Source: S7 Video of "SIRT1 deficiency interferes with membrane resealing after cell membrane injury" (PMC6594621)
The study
The authors ask what SIRT1, an NAD+-dependent protein deacetylase, does in skeletal muscle, using muscle-specific knockout mice and cultured mouse C2C12 cells. In C2C12 cells they injure the plasma membrane with a laser and compare cells in which SIRT1 is inhibited or knocked down with controls.

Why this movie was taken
It is the control for the knockdown experiment. The C2C12 myoblasts were transfected with Control-siRNA (30 nM, assayed at 48 h); a companion movie shows Sirt1-siRNA. Green is FM1-43 (10 µM in the medium), a membrane-impermeable fluorescent dye used to follow dye entry into injured cells. A 1 x 1 µm area was irradiated at 405 nm, five times over about 20 s, after about 20 s of imaging before injury; imaging then continued for 4 min. Single panel, confocal, 100x oil objective, about 5 s per frame; printed clock (h:min:s) from 0:00:00.442 to 0:04:36.245. No scale bar is given. A white arrow is drawn in the frames; the paper does not explain it, but it probably marks the laser site.

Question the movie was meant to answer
After laser injury of a control-siRNA cell, does FM1-43 fluorescence in the cell change, where, and over what time?

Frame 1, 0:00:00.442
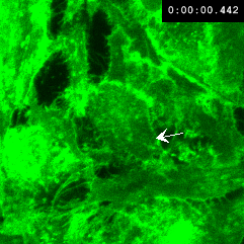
These are C2C12 myoblasts, mononucleate muscle precursors, packed into a nearly continuous sheet with their plasma membranes intact or presumed so. FM1-43 barely fluoresces in water but brightens once it inserts into lipid. It cannot cross a sealed bilayer, so it stains the outer leaflet and whatever membrane the cell takes up by endocytosis. That explains why the cell-free gaps stay dark despite dye in the medium, while cell margins and the thin processes reaching into the gaps, probably filopodia or retraction fibres, stand out.

A laser wound should let dye reach the abundant internal membranes, so local fluorescence would rise until the hole closes. In other cells, inflowing Ca2+ drives resealing through vesicle fusion, annexins and, in muscle, dysferlin; vesicles reach the damage within seconds (PMC9970828). Control siRNA should leave SIRT1 in place, making this the reference for repair.

The cells are now at baseline, about 20 s before irradiation. The arrow points to the margin of a broad, dim cell with faint mottling. A small stained spot already sits beside the arrowhead, probably a membrane fold or process at the cell border, so it cannot be a wound response. Several neighbours are already near saturation, perhaps from membrane lying in the focal plane, endocytosed dye or earlier damage; one frame cannot separate these. Any wound response must therefore be judged against this cell's own starting signal.

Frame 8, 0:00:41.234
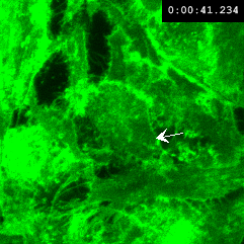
The targeted myoblast shows the first sign of a wound: FM1-43 signal inside the cell beside the arrow dips and then climbs past its starting level. The clock skips from 0:20 to 0:32, where frames otherwise come every 5 s, so pulses were probably delivered in that break. Just after it the signal beside the arrow is about 3% below baseline, and this is the strongest dip of its size in the field. By 0:36 it is back to baseline and by 0:41 it is about 4% above it, against frame-to-frame noise of about 1%.

The dip is most likely dye bleached by the 405 nm beam, which supports reading the arrow as the laser site. The rise fits dye entering through a small breach and binding internal membranes there. It is confined to the part of the cell nearest the arrow; the cell's centre and the neighbours stay within about 1% of baseline, so general dye uptake does not explain it. Refilling by unbleached dye alone would not overshoot the starting level, though stained vesicles gathering at the site could add to it. The vehicle-treated control cells of this study show the same dip and then a rise, much larger, so this laser treatment can open C2C12 membranes. Here the change is too faint to see as a bright patch.

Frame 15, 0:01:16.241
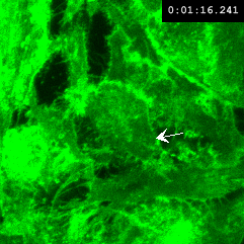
The targeted myoblast has taken up a small amount of FM1-43 beside the arrow, and the uptake slows early. Signal there reaches about 5% above its pre-injury level by 0:46 and about 6% by 1:16, so most of the gain came within roughly 25 s of the pulses starting. It is strongest next to the arrow, weaker further in and absent at the cell's centre, as expected if dye enters at one point of the margin and is caught by nearby internal membranes before it can spread.

Slowing so soon suggests that the breach was small or closed quickly, probably by the Ca2+-driven fusion described earlier; a large hole left open should have kept feeding dye inward. The change is too slight to form a visible patch, and the cell keeps its outline without blebbing or retraction. The dimmer cells elsewhere lose about 3% of their signal over the same period, probably by bleaching or slight focus change, so the targeted cell is rising against a falling background and its true gain may be a little larger.

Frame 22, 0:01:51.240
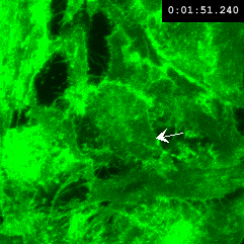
The targeted myoblast holds its early gain: FM1-43 signal beside the arrow stays about 6% above its pre-injury level from 1:16 to 1:51, with no visible patch and no blebbing. In other myoblasts injured by laser in FM1-43, a dye signal that levels off is taken as successful repair, and one that keeps climbing as failure (PMC7432481). By that standard this cell has probably resealed.

The levelling is not perfectly secure, because the dimmer cells lose about another 3% meanwhile, so bleaching or focus change could be cancelling a slow leak. The centre of the targeted cell is a better comparison, being in the same cell and plane: it slips by 1 to 2%, so the excess beside the arrow has crept up only from about 6% to 7%. Any remaining dye entry is therefore much slower than in the first seconds. Neighbours keep their outlines, and the fine processes crossing the cell-free gaps shift slightly, as ordinary filopodial or retraction-fibre movement would.

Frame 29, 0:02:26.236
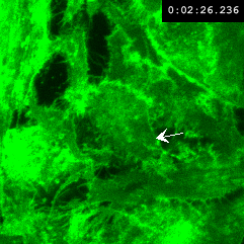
The targeted myoblast still carries its small dye gain and adds little to it. FM1-43 signal beside the arrow is about 7% above its pre-injury level at 2:26, the cell's centre is at its starting level, and the difference between them is about 8%, close to what it was 35 s ago. Dye that entered early has stayed near the laser site, as expected if it is bound to internal membranes, and no large new entry is visible.

The dimmer neighbours are not steady: as a group they are about 7% below their starting signal, and the long, weakly stained cell that borders the targeted one has lost about 12%. Bleaching, slight focus change or membrane thinning could each do this. It makes the rise in the targeted cell more convincing, since overall illumination did not increase, but it also means the size of the gain is uncertain by several per cent. The brightest neighbours are near saturation and could not show uptake. The targeted cell keeps its outline without blebbing, so it is behaving as a cell with a closed or nearly closed barrier.

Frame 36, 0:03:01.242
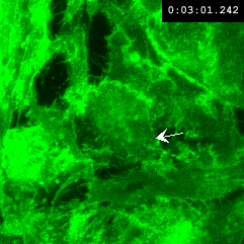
The targeted myoblast keeps the dye it gained, and the wound-side excess no longer grows. FM1-43 signal beside the arrow is about 8% above its pre-injury level at 3:01 and the cell's centre is at its starting level, so the difference has been steady at about 8% since 2:26. That steady difference, more than two minutes after the pulses, is what early resealing would leave behind.

Small bright spots in the cytoplasm shift or fade, as dye-loaded endosomes moving through the focal plane might, but they do not gather at the laser site. There is therefore no visible sign here of a vesicle-rich repair patch, although patches in other cells can be too small or brief for this view. The cell's mottling is becoming softer, so its membranes are rearranging or leaving the focal plane, and small changes in signal across the whole cell should be read with care. The dimmer neighbours are now about 9% below their start, continuing the slow loss seen earlier, and nothing suggests general dye loading.

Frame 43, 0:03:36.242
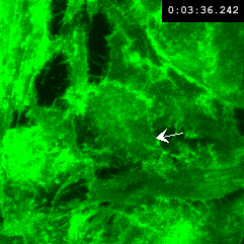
The targeted myoblast brightens slightly across its whole body, including its centre, which had been flat until now. Between 3:01 and 3:36 its centre rises from its starting level to about 2% above it, and the region beside the arrow from about 8% to 10%, so the two climb together and the wound-side excess does not increase.

Two causes are possible. Dye that entered at the margin may be redistributing through the cell's internal membranes, or a slow leak or endocytosis may be adding dye. Alternatively the focal plane may be shifting relative to this cell: its fine mottling has lost about a fifth of its contrast since the start, which favours a contribution from focus or cell height. The dimmer neighbours have stopped losing signal but are not gaining it, so the change is not simply brighter illumination. FM1-43 caught on internal membranes is largely trapped once a hole closes, so the steady excess beside the arrow records a small early influx, and still argues against a large lesion that stayed open. Neighbouring cells keep their outlines.

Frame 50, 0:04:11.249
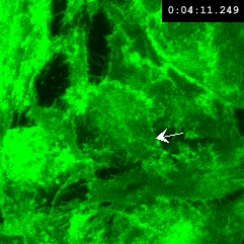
The targeted myoblast continues to brighten slowly and broadly. By 4:11 FM1-43 signal is about 12% above its pre-injury level beside the arrow and about 5% at the cell's centre; both rose by 2 to 3% in this interval, so the extra signal is cell-wide and the excess at the laser site stays near 7 to 8%. A wound reopening at the arrow should have raised that site first, so late failure of a repair patch is unlikely.

Spread of dye already inside, slow uptake by endocytosis and a small leak remain possible, as does a change in focus or cell height, because the mottling stays soft. The dimmer cells elsewhere rise by less than 1%, so the targeted cell is outpacing most of them, although a heavily stained cell on the far side of the large gap is also still brightening a little without having been wounded. The small stained spot beside the arrowhead has not grown or spread inward. Neighbouring cells keep their outlines and fine processes, so the sheet shows no spreading damage.

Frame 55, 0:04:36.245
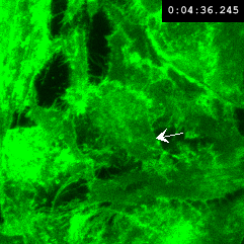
The targeted myoblast ends the movie with a modest dye gain and no collapse. At 4:36 FM1-43 signal is about 13% above its pre-injury level beside the arrow and about 6% at the cell's centre. The last rise is again shared by the whole cell, so the excess at the laser site is still about 7%, close to what it was two minutes after injury. The small stained spot by the arrowhead has neither grown nor spread, the outline holds, and fine processes in the nearby gaps shift only slightly.

The movie's answer has two parts. A small, local entry of dye appeared within about 25 s of the pulses starting and soon slowed, which fits a limited breach that resealed with SIRT1 present. A slower, cell-wide rise followed after about three minutes; it may be dye spreading or slow uptake, but focus change and a parallel rise in an unwounded cell make it hard to assign to the wound. Resealing is inferred from the slowing, not seen. This cell alone also cannot show that SIRT1 is what limited the entry, since the size of the original hole may differ from cell to cell.

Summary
FM1-43 fluoresces when it inserts into lipid and cannot cross a sealed bilayer. It therefore marks surface and endocytosed membrane, and should light up a cell's internal membranes if a wound lets it in. In other cells, Ca2+ inflow through a wound drives resealing by vesicle fusion and repair proteins (PMC9970828), which limits dye entry.

At 0:00 the targeted C2C12 myoblast was dim and mottled, within a nearly continuous sheet of unevenly stained cells. The clock skips from 0:20 to 0:32, probably while pulses were delivered. Just afterwards the signal inside the cell beside the arrow was about 3% low, probably bleached by the beam, and then it rose past its starting level, to 4% above by 0:41 and about 6% by 1:16. The gain faded with distance from the arrow and was absent at the cell's centre. The excess beside the arrow over the centre then settled at 7 to 8% from about 1:50 to the end, which suggests that a small breach closed early. After about 3:00 the whole cell brightened slowly, its centre by about 6% at 4:36, while its mottling softened; dye spread, slow uptake or a focus change could each contribute. The cell neither blebbed nor collapsed, and fine processes in the gaps kept shifting.

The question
FM1-43 fluorescence in the targeted control-siRNA cell does change, but so little that it is hard to see by eye. It rises first inside the margin beside the arrow, within about 25 s of the pulses starting, then slows. Beside the arrow it ends about 13% above baseline, of which about 6% is shared by the whole cell. The dimmer cells elsewhere lost 7 to 9% meanwhile, so brighter illumination does not explain it. Comparing 0:20, 0:32, 0:46 and 1:16 shows the wound response best; 3:01 and 4:36 show the later, broader rise.

The movie answers the question fairly well for one cell: local entry is small and early. Levelling of the dye signal is taken as repair in other laser-injured myoblasts (PMC7432481), but a hole closing is not seen directly, and bleaching may hide slow entry. In the companion Sirt1-siRNA movie the area beside the arrow gains roughly half its starting signal and a stained zone spreads through the cell. That contrast fits poorer repair without SIRT1. However, vehicle-treated control cells in other movies of this study also gain well over half beside the wound, so cells vary widely and one pair cannot settle it.

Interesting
1. Neighbouring myoblasts differ greatly in FM1-43 staining before injury, and the differences persist. This could reflect endocytosis, membrane folding, cell height or earlier damage, perhaps from transfection. The pattern is certain, the cause is not. Z-stacks, an impermeant nuclear dye and dye washout would separate these.

2. Small stained spots sit within a cell-free gap among fine processes, in early and late frames. They could be membrane left behind by moving cells, or tips of processes touching the glass. I am fairly sure of the spots and unsure of their identity. A membrane-targeted fluorescent protein with integrin and tetraspanin labelling, followed for longer, would test this.

3. The heavily stained cell across the sheet from the arrow has a rounded, uneven border facing a small gap at 0:00 and a straighter, sharper one from about 1:50, and the dark area of that gap grows by roughly a third to a half by 4:36. Tension or local retraction could do this, though focus and the general loss of signal could contribute. I am moderately sure of the change. Actin imaging with and without a myosin II inhibitor, plus unirradiated fields, would show whether it is contractile and laser-independent.

